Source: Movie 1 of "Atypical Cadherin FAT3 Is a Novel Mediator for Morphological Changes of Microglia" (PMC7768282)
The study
The authors use BV2, a mouse microglial cell line, to ask how culture medium, the purine derivative hypoxanthine and the atypical cadherin FAT3 relate to cell shape. They measure shape in still images and live recordings as the ratio of maximum to minimum Feret diameter.

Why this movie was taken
It is the no-hypoxanthine condition of a live-imaging comparison; a companion movie has 15 µM hypoxanthine added. Cells were plated for 24 h, then switched to DMEM containing LPS (1.0 ng/µl in the methods, 1.0 µg/µl in the figure legend) and imaged with a 20× objective. It is a single greyscale transmitted-light view, apparently phase contrast, with no fluorescent marker. The paper states one frame per 15 min for 12 h; the file has about 61 distinct images, more than that would give, so its exact span is unsure. No clock or scale bar is visible in the frames supplied.

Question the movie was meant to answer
How does the shape of individual BV2 cells behave over time without added hypoxanthine, and how long does a cell keep a given shape?

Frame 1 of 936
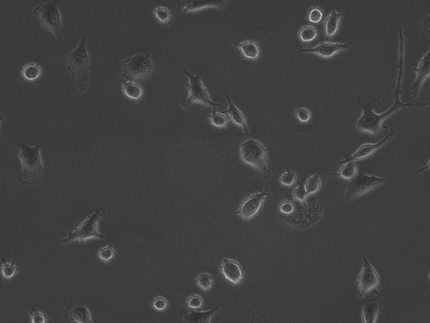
These BV2 cells, an immortalised mouse microglial line, are living side by side in very different shapes, though all share the same dish and medium. A microglial cell's outline reflects a balance: actin polymerisation pushes out lamellipodia and filopodia, adhesions hold them, actomyosin pulls the rear and cortex inward, and microtubules support long processes. In brain, such remodelling serves surveillance and phagocytosis; LPS, acting through TLR4, is known to shift microglia toward an inflammatory state and often alters their shape.

Here, small round cells with strong phase halos stand tall and are weakly spread; some still carry short spikes, probably filopodia or retraction fibres. Spindle-shaped cells taper at both ends, and one cell extends a long process that branches into two thin arms several cell bodies long. Others lie flat and faint, with a fan-like margin. One very thin, granular, broadly spread cell lies beneath or against a cluster of rounder neighbours; its granules may be vacuoles or ingested material.

The density is low, so most cells have free substrate and crowding cannot explain most of these shapes. A single frame cannot tell stable subtypes from passing phases of one motile cycle; following individual cells without added hypoxanthine will test that.

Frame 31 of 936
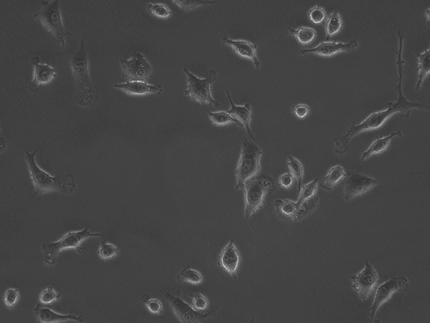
Several BV2 cells have changed shape within one image interval (nominally 15 min), so for these cells shape is a passing state rather than a fixed subtype. The rounded cell touching a flat neighbour has become a two-ended spindle, another with one short process has elongated at both ends, and an isolated round cell has spread at its sides. Their weaker halos fit thinner, flatter bodies. Change also runs the other way: the long spindle beside the branched cell has shortened as its tail drew in.

Probably actin-driven protrusion and new adhesions flatten and polarise these cells, while actomyosin retracts the rear. The branched cell keeps its long process, perhaps microtubule-supported, while its body extends a ruffled, fan-like front the opposite way.

Not every cell switches: some stay round and one flat triangular cell barely changes, so persistence varies. LPS and the recent medium change may contribute, but without a control here neither can be credited.

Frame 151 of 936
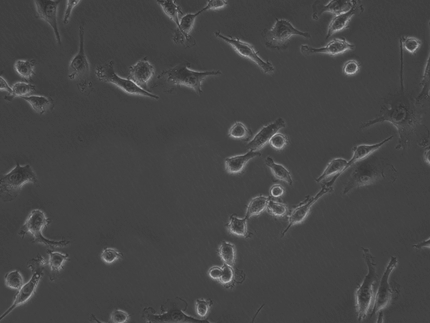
Some BV2 cells are proliferating here, and division resets their shape. The two large flat neighbours near the centre and the tapered cell below them withdrew their edges and became large, bright-haloed spheres, then each sphere gave way to a touching pair of smaller round cells. That sequence is mitotic rounding and cytokinesis: in other cells, adhesions loosen, cortical actomyosin stiffens and swelling raises internal pressure, making room for the spindle. Several daughters have since respread, and the middle pair now forms polarised cells still linked by a thin strand, possibly a lingering bridge or contact.

Roundness therefore has more than one cause. A small isolated cell stayed compact without dividing, so it is probably just weakly spread.

The branched cell's body pulled back its ruffled front and flattened, while its long process thinned but persisted, so parts of one cell remodel independently. The flat cell beside the cluster remained spread throughout, confirming that shape persistence varies between cells.

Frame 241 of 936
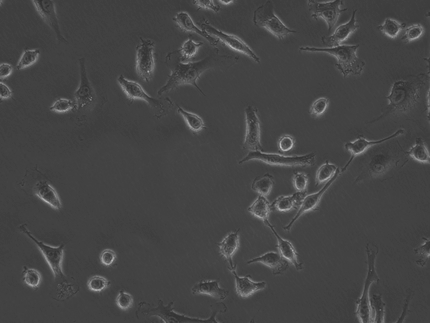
Some BV2 cells are crawling apart, and the shapes they take mark phases of that movement. Over three image intervals, the lower cell of the strand-linked middle pair ruffled on the side facing free substrate, then opened a broad fan and advanced, drawing the link into a long thin strand. It has since narrowed to a spindle, with the strand still reaching its presumed sister at the cluster. Probably actin polymerisation drives the front. Because these two cells have been joined since they respread, the strand may be a persisting bridge from division rather than only a late-releasing tail; in other dividing cells, daughters pull on their bridge as they respread and move apart (PMC9730121).

Above them, elongated cells shortened into compact bodies, and two long, flat, touching cells then appeared in their place, so elongation is readily reversed. The branched cell's long process, which had persisted until now, is gone, and the flat body has put out a different, shorter process: even long extensions turn over.

Yet the round cell beside the elongated pair stayed round without dividing, and the thin, flat cell stayed spread. Motile cells change quickly while others hold their shape in the same medium.

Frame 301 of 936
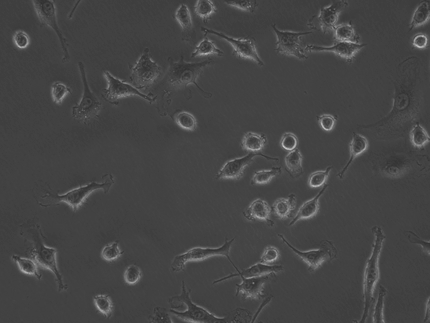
The crawling cell has now separated from its presumed sister in the central cluster. Its front reopened into a fan while the strand stretched thin; the strand then parted close to the cluster, leaving a tapered tail on the crawler and a small nub on its rounder, ruffled sister. Since the two had been linked from division onward, late abscission of a bridge is as likely as release of a trailing process, and this view cannot separate them.

The two long, touching cells also lost their shape. One shortened into a spiky, compact body; the other spread a lamella at one end, then gathered its body there and left a thin tail behind. Probably actin built the front before actomyosin contraction drew the rear in. At the far left, a compact cell fanned out, then became a spindle, so a fan can precede elongation. A tapered cell above the cluster rounded, then became oval without dividing.

The bright round cell changed only briefly, and both very flat cells at right stayed spread. Persistence still varies widely, with long shapes turning over within two image intervals, nominally half an hour.

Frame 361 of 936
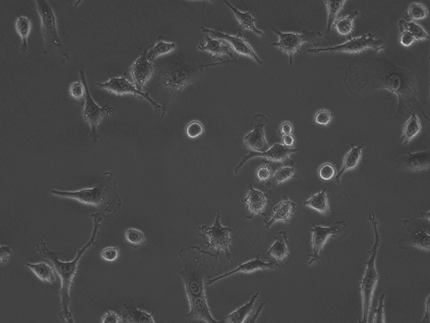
One bright round cell in the central cluster has probably divided: where a single sphere sat beside an oval cell there is now a touching pair of smaller spheres, with neighbouring cells still accounted for. At least the last part of its long roundness was therefore probably mitotic. Two round cells at lower left also touched but then separated. They were already two cells beforehand, so contact alone does not show division.

Elsewhere, branching arises anew: a lower-left cell has extended several long arms, one reaching a neighbour that switched from a spindle to a broad fan with a trailing tail. Protrusion, probably actin-driven, is offset by retraction nearby, where a long cell has collapsed into a spiky body, its spikes perhaps retraction fibres. Two tapered or oval cells have become bright spheres, their fate still open.

The formerly branched cell at right, now very flat, redirected its thin lamella yet stayed flat, so a lasting shape can still have a moving edge; the other flat cell is reaching the field edge. At the lower edge a large, thin cell shows two nuclei side by side. Failed cytokinesis or cell fusion could explain it.

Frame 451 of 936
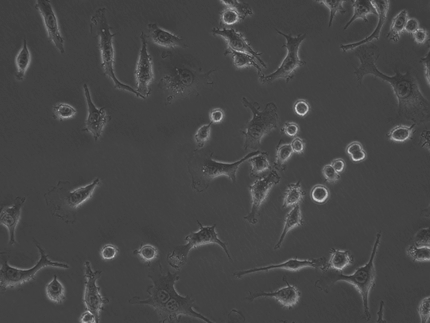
The two bright spheres whose fate was open were mitotic: each has become a pair of small round daughters. A sphere near the upper right corner also became a touching pair, a further division. Another cycle is under way beside the central pair, where a spindle-shaped cell drew in its ends, rounded and now has a dumbbell outline, probably a cytokinetic furrow closed by an actomyosin ring. The triangular cell below also withdrew its corners into a bright sphere, probably entering mitosis.

Respreading is uneven and reversible. In the left pair, one daughter tapered first while its sister stayed round; the two then swapped, the tapered one rounding as the other tapered, with a thin link still between them. The small pair from the earlier probable division remains compact. The two round cells at lower left also stay round without dividing, so roundness is not always mitotic.

Meanwhile, a tailed cell in the central cluster reversed polarity: a broad fan opened where its tail had pointed, leaving a new tail anchored at the cluster. Probably actin assembly shifted to the old rear. The very flat cell at right stretched a long arm and then shortened it, so its outline is less persistent than I suggested, although it remains thinly spread.

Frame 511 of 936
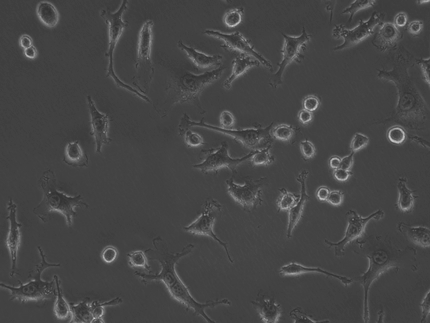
Cell division continues to take BV2 cells out of their elongated shapes. Both open cases resolved: the dumbbell cell and the former triangular cell each gave rise to two daughters. A spindle cell at far left then rounded into a bright sphere and became a touching pair within two image intervals (nominally half an hour), consistent with mitotic rounding and cytokinesis. At right, an oval cell has become a sphere, perhaps entering mitosis. The dumbbell's daughters already seem to be tapering, linked by a thin strand, while the triangular cell's pair remains round, so respreading is uneven.

Interphase shapes also turn over. The thin, flat cell at the top of the central cluster contracted, then sent out a process several cell bodies long. The reversed cell stretched away from the cluster, then shortened while its tail stayed attached. Probably protrusion outran adhesion release before contraction gathered the body.

Of the two lower-left round cells, one spread and one stayed round. The very flat cell at right reshaped its arm yet remained flat.

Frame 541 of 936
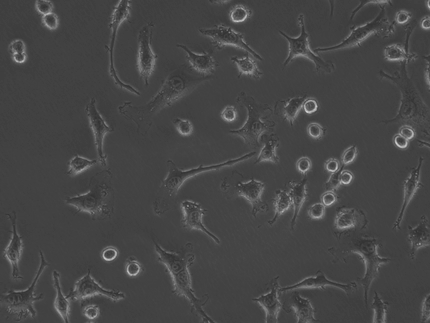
The reversed cell in the central cluster has turned its polarity into real travel: within one image step (nominally 15 min) its body moved about two round-cell widths away and a thin fan opened ahead, while its tail stretched into a long strand reaching a cell at the cluster. Probably actin drives the front while rear adhesions fail to release. Its upper neighbour did the opposite, withdrawing its long process and becoming a flat, ruffled cell.

Division continues. The sphere beside the very flat right-hand cell became a touching pair, confirming mitosis, and the oval cell at upper left has probably divided too. The triangular cell's daughters remain round, while the dumbbell's tapered daughters still appear linked.

Arms also turn over: the multipolar cell at lower right probably collapsed into a compact, ruffled body, while a cell near the top now has several arms. At lower left, the cell that had spread rounded again beside its persistently round neighbour, so spreading after rounding is reversible.

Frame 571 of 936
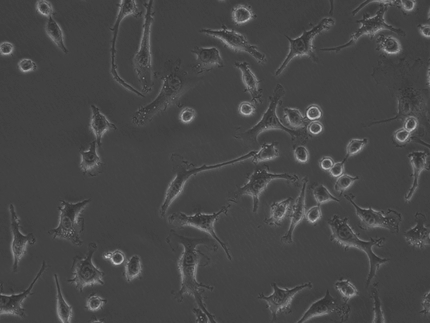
Newly divided BV2 cells are leaving their rounded state, but sister cells do so unequally. At upper left one small pair has separated, strengthening the reading that it arose by division; in the pair above, one cell has become a spindle while its partner stays round. One of the triangular cell's presumed daughters has probably tapered and grown a thin tail. The dumbbell's daughters still appear linked. Adhesions probably re-form at different rates in each cell.

Interphase cells are reshaping too. The reversed cell has turned, drawing its body into a spindle angled away from its tail, which still holds at the cluster: direction changes faster than the rear releases. Its upper neighbour has replaced its ruffled margin with three arms joined by concave edges, probably pulled taut by actomyosin between adhesions.

At lower left, the persistently round pair is diverging: one is oval and flatter, the other carries small bright bodies, perhaps blebs or early damage.

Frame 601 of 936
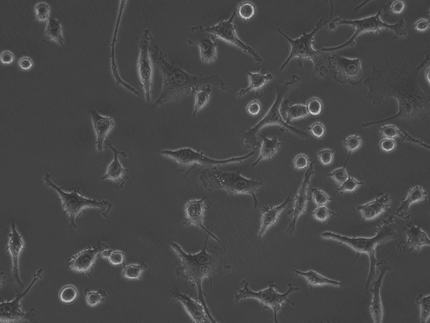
The reversed cell is recovering tail material while keeping its elongated shape. Its bent body has straightened into line with the tail, which is shorter and thicker and ends beside the cluster cell; a front still points away. Probably actomyosin tension shortened the tail faster than its far end could release, although the end may now be loose. Its upper neighbour keeps three thin arms joined by concave edges while the arms shift and lengthen, so that branched form has outlasted one image step. Below it, a different cell has drawn in its arms into a flat, granular body with a short tail.

Daughter cells can also reverse their respreading: the triangular cell's tapered daughter withdrew its tail and is compact again beside its partner. The dumbbell's presumed daughters have shortened too, yet a now hair-thin strand still joins them, consistent with a persisting bridge or a contact fibre.

At lower left, a bright sphere replaces a spindle, possibly entering mitosis. Nearby, the cell with small bright bodies persists, so these do not yet indicate death.

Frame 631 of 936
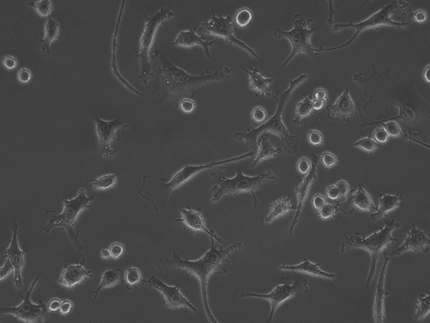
Division again turns single spheres into small daughters: the lower-left sphere is now a touching pair, so its rounding was mitotic. Within the central cluster, the large sphere beside an oval cell has probably divided too, although one member of the new pair carries a small bright body that could be a bleb or debris.

The strand between the dumbbell's presumed daughters is gone. One probable partner has tapered and now touches the pair beside the flat right-hand cell, while the other has probably rounded beside its neighbour. Loss of a late bridge or of a contact fibre would look alike.

The reversed cell has opened a very broad, thin lamella ahead while its straight tail still ends at the cluster, making the release I suggested less likely. Probably actin extends the front faster than rear adhesions yield.

A tapered cell below the thin, flat upper cell has become a bright sphere; mitosis or simple detachment remains open.

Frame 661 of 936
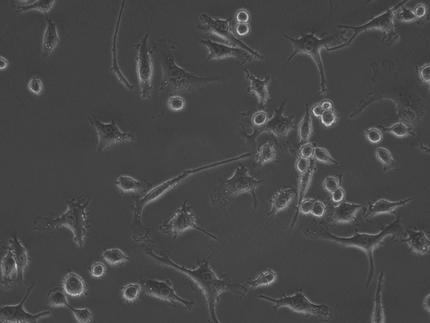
Division and process turnover are both under way. At the top of the field, a bright sphere beside a ruffled cell has become a touching pair. That cell had already been round for several images, first with a rough margin and only lately as a smooth, bright sphere, so probably just the last part of its roundness was mitotic. The lower-left daughters have already tapered while a strand still joins them, so respreading can begin within one image interval. The sphere below the thin, flat upper cell remains single, its cause still open.

The reversed cell has lost its broad lamella; its body has moved forward and its front has narrowed into a thin, bent process, yet its tail still ends beside the cluster. Probably the lamella retracted except where adhesions held. In the cluster, a cell has withdrawn its long process into a compact, spiky form, while the large binucleate branched cell below has extended a long arm toward the reversed cell's front.

Beside the cluster, the triangular cell has probably rounded against a small pair; mitosis is possible. The very flat right-hand cell again reshaped its arms but stayed flat.

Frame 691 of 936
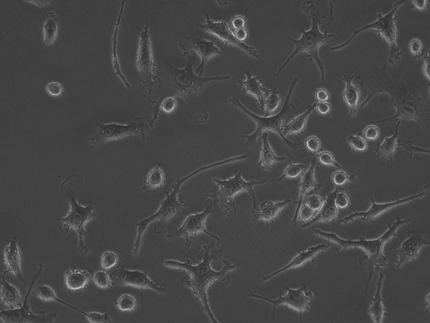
Shape change stays widespread in this image step, with process-bearing shapes forming and collapsing side by side. The reversed cell replaced its bent front with a thick, blunt process and a wider, spiky body, yet its tail still ends beside the cluster. Its large branched neighbour withdrew the arm reaching toward that front and opened curved, ruffled lamellae. In the cluster, a flat cell became a long-armed star with concave edges, probably contractile tension between adhesions, while cells at right and below stretched into long spindles.

Rounding was not always division: where a possible mitotic cell sat against a small pair, only two spheres remain and a spindle has appeared nearby, probably the cell respread. The sphere below the flat upper cell is still single, making weak adhesion more likely than mitosis.

The new pair at the top stays round, while the lower-left daughters have moved apart, stretching their connecting strand.

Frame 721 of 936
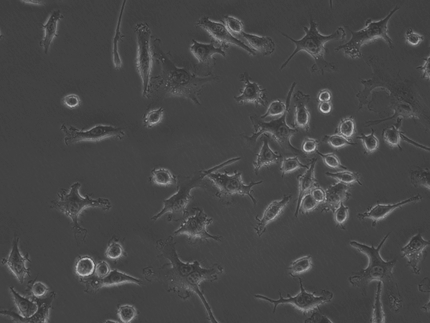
Recently rounded BV2 cells are spreading again, while several process-bearing cells pull in. At the top, the new daughters have diverged: one is oval, the other elongated with a broad, flat end. In the central cluster, some small round cells have probably become tapered or spindle-shaped, yet the touching pair above them stays round, so regaining adhesion and polarity is not synchronous.

The single sphere near the flat upper cell has become a small tapered cell without dividing, further weakening mitosis as its cause. At lower left, a large cell that was already compact with a rough margin is now probably the smooth bright sphere there, perhaps entering mitosis, and the daughters' connecting strand is no longer visible.

The cluster's star-shaped cell has lost its left arm and flattened. The reversed cell withdrew its blunt front, its tail still ending beside the cluster, so the advance stalled; probably actomyosin contraction outpaced protrusion. A spindle below became a compact oval, whereas the very flat right-hand cell stayed spread.

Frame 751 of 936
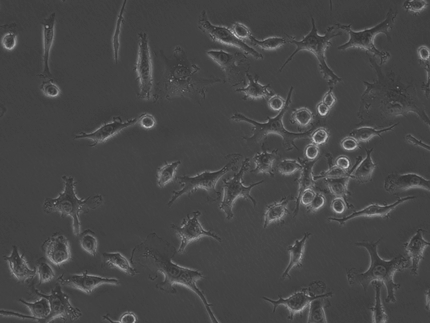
Many small BV2 cells have withdrawn the short tails they had just regained, so respreading after rounding is again reversible. On the right of the cluster, several tapered cells give way to compact, bright-haloed ones, while others there stretch out a process or flatten. I cannot match every cell across this step, but no new division is clear. The touching pair above them, long compact, now has one member growing a pointed tip, probably a first stable adhesion.

The reversed cell has moved back toward the cluster as its tail shortened, leaving a thin process at its former front. Probably the tail adhesion held while contraction pulled the body toward it. The star-shaped cell has regrown its left arm, and the compact oval below has become a spindle again. The large branched cell has opened a broad, thin fan opposite its tail, a polarised shape.

At lower left, the bright sphere has probably respread as a flatter, granular cell, weakening mitosis as its cause. The very flat right-hand cell remains spread.

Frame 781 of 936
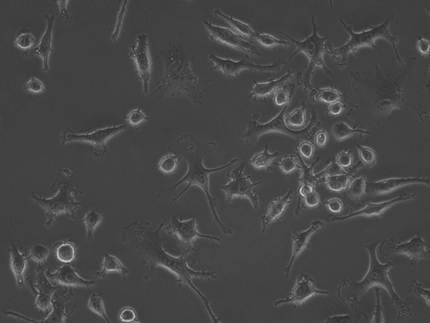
The reversed BV2 cell has abandoned its two-ended shape within one image step. It now sends a long, thin process away from the cluster and opens a faint lamella on the opposite side, while the arm toward the cluster ends where it did before. One adhesion site thus seems to outlast several changes of polarity, probably anchoring the cell as actin builds competing fronts. The large cell below it keeps both fan and tail and adds a side arm.

At the top of the cluster, a fan-shaped cell and a spiky one have elongated, and one member of the touching pair has flattened while its partner stays round. The star-shaped cell has shortened its left arm and curves around a round neighbour; overlap is likelier than engulfment, which this view cannot resolve.

At lower left, the granular cell is a bright sphere again, so mitosis, which I had discounted, is reopened. The very flat right-hand cell drew in an arm but stayed spread.

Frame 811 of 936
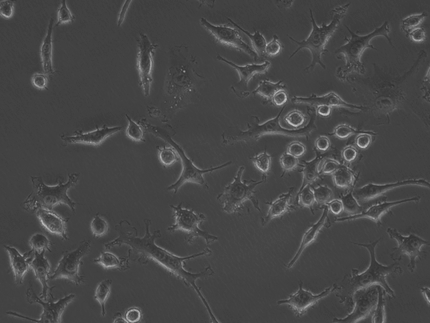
Within one image step, the reversed BV2 cell has again changed its axis. Its faint lamella has given way to a thick process reaching a small tapered cell, while the long process pointing away from the cluster is gone. Its arm toward the cluster ends near the same place, so that adhesion probably outlasted another switch of fronts. The large cell below narrowed its fan into an elongated, ruffled front but kept its tail.

At lower left, the bright sphere is gone and a single spread, oval cell lies nearby. It has probably respread, so mitosis is disfavoured again. At the upper right edge, a touching pair replaces a lone round cell; division is possible, but a neighbour may have entered from outside.

Shape also diverges locally: an oval cell above the cluster has become a long spindle beside its still-round neighbour, while a tapered cell in the upper group has probably rounded. The star-shaped cell lengthened its left arm and still curves around its round neighbour. The very flat right-hand cell stays spread.

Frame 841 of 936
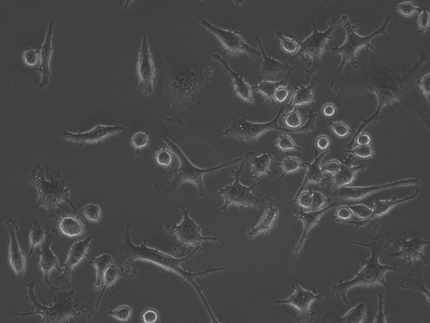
Even the most persistent shape in this field is now being remodelled. The very flat right-hand BV2 cell has sent a long, curved process to two small cells at the cluster's edge, and its central body stands out more, so it probably gathered inward as actin built the arm. Those two cells are probably neighbours brought together, not daughters.

The reversed cell shortened its thick process, while its arm toward the cluster advanced about half a cell width, ending beside a spiky cell. That corrects my fixed-anchor reading: the tip can creep forward again. The large cell below lost most of its ruffled front but kept its tail.

The long spindle above the cluster has probably collapsed into a compact, spiky cell, while its long-compact neighbour is still round, so these two remain out of step. By contrast, both members of the pair at the upper right edge are now tapered or oval and have moved apart. The star-shaped cell's round neighbour has become teardrop-shaped, showing it still remodels its own edge.

At lower left, the oval cell is probably the large bright sphere now present; mitosis is open again.

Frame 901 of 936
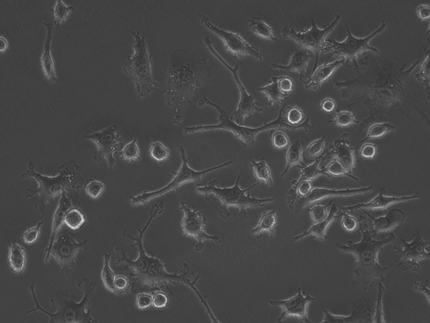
These BV2 cells keep trading one elongated form for another, and even the largest arms are short-lived. The very flat right-hand cell has withdrawn the curved process it had just built, in at least two steps, and is faint and widely spread again. The two small cells it touched have moved apart, supporting my reading that they were neighbours.

The reversed cell first pushed a fan-ended process away from the cluster, then firmed it into a long, thick arm while two older arms remained. Probably microtubules and adhesions stabilise what actin began. The large cell below has extended a knobbly process opposite its lasting tail. The star-shaped cell now has two left arms, but its teardrop neighbour has become round again.

At the lower edge, two round cells now touch, but they were already separate, so this is not division. At upper left, a round cell left its spindle neighbour for the field edge without spreading, probably weakly attached. The lower-left bright sphere persists undivided; mitosis remains possible.

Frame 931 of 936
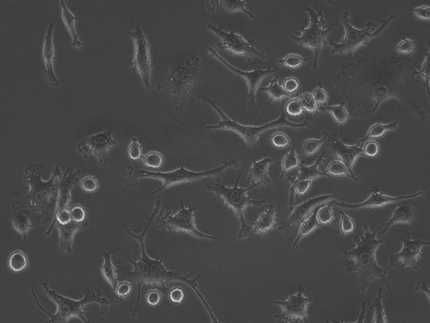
The lower-left BV2 sphere has divided: two smaller touching spheres now occupy its place, so at least its final rounding was mitotic and my swings against mitosis were wrong for that phase. At the left edge, an oval cell has rounded into a bright sphere, its fate open. The two round cells at the lower edge have separated, confirming contact rather than division.

These changes fall within one image step. The reversed cell has drawn in its upper arm and straightened into a nearly two-ended spindle, with a ruffled fan at its outer tip, probably renewed actin assembly. The star-shaped cell's round neighbour has moved out of its curve toward small compact cells, favouring overlap over engulfment. Above them, a flat cell and a spindle have probably compacted, whereas a flat, granular cell at upper left has narrowed into a spindle.

The very flat right-hand cell remains spread. Without added hypoxanthine, these cells mostly reuse shapes rather than keep them, though persistence varies; this movie alone cannot show hypoxanthine's effect.

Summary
BV2 cells remodel continuously. Actin probably pushes out fans and arms, adhesions hold them, and actomyosin gathers the body. The file holds 32 distinct images, each shown for 30 frames, so at 15 min per image it spans about 7.75 h; times are nominal. At the start, round, spindle, branched and flat cells coexist; by frame 31 (15 min) several have switched. By frame 151 (1.25 h) some have rounded and divided, and divisions recur to frame 931 (7.75 h), at least about fourteen in view. Visible cells rise from roughly 40 to 60, though migration across the edges also contributes. From frames 151 to 301 (1.25–2.5 h), a new daughter crawls away from its presumed sister until the strand joining them parts. Another cell reverses polarity by frame 451 (3.75 h), then repeatedly exchanges fans and arms while one arm still ends near the same place at the cluster. Daughters respread unevenly, and some round again. The right-hand cell that began with a long branched process flattens by about frame 121 and stays spread to the end, despite moving its margins.

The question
Partly answered. Without added hypoxanthine, individual cells switch among round, spindle, fan-shaped and branched forms, in both directions. Many shapes change within one or two images, nominally 15–30 min (frames 31, 241–301, 691–811). In a rough measure of isolated cells (78 one-step links, outlines including the halo and some touching daughters), the Feret ratio crossed 1.5 in about a quarter of links, and the rank correlation of ratios fell from about 0.6 after one image to 0.4 after two. Others hold for hours: the very flat cell from about frame 121 to 931 (nearly 7 h), and a small lower-left cell stays round and undivided from frame 1 to 541 (4.5 h). Persistence therefore varies between cells, with no single lifetime. Mitotic spheres usually last one to three images before a pair appears, so division should be separated from interphase shape change; one cell at the top was round for over an hour before dividing. The same rough measure in the 15 µM hypoxanthine movie, which has 49 images or 12 h, gave about 31% crossings, so it does not separate the conditions. Neither hypoxanthine nor LPS can be credited from this movie alone, and imperfect matching in crowded areas prevents a reliable average.

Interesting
1. Presumed sisters respread out of step and stay joined by strands: one pair swaps tapered and round forms (frames 421–451), and another stays linked from frame 121 to 271 (nominally over 2 h after division is included). Unequal adhesion recovery, or tension through a late bridge, could explain this. I am fairly confident of the asymmetry, not its cause. Lineage tracking with midbody, paxillin and F-actin reporters would test whether the strands are true bridges.

2. The large lower branched cell is binucleate: two nuclei with distinct nucleolar patterns can be followed from frame 361 to 931 (4.75 h), without rounding or dividing, while the cell keeps a tail toward the field's lower edge from about frame 601 and repeatedly rebuilds its other arms. Failed cytokinesis or fusion could have produced it, and extra size or two microtubule-organising centres might favour many arms. Confidence is high for the two nuclei, low for the cause. Longer lineage imaging with nuclear and centrosome markers, and comparing arm number in mono- and binucleate cells, would test this.

3. The very flat right-hand cell was not seen dividing while others proliferated. Only one nucleus is evident, so binucleation does not explain it; it could be polyploid, senescent, strongly activated or simply between divisions. Confidence in any explanation is low. Longer tracking, followed by DNA content, EdU, senescence and inflammatory marker measurements, would distinguish these.

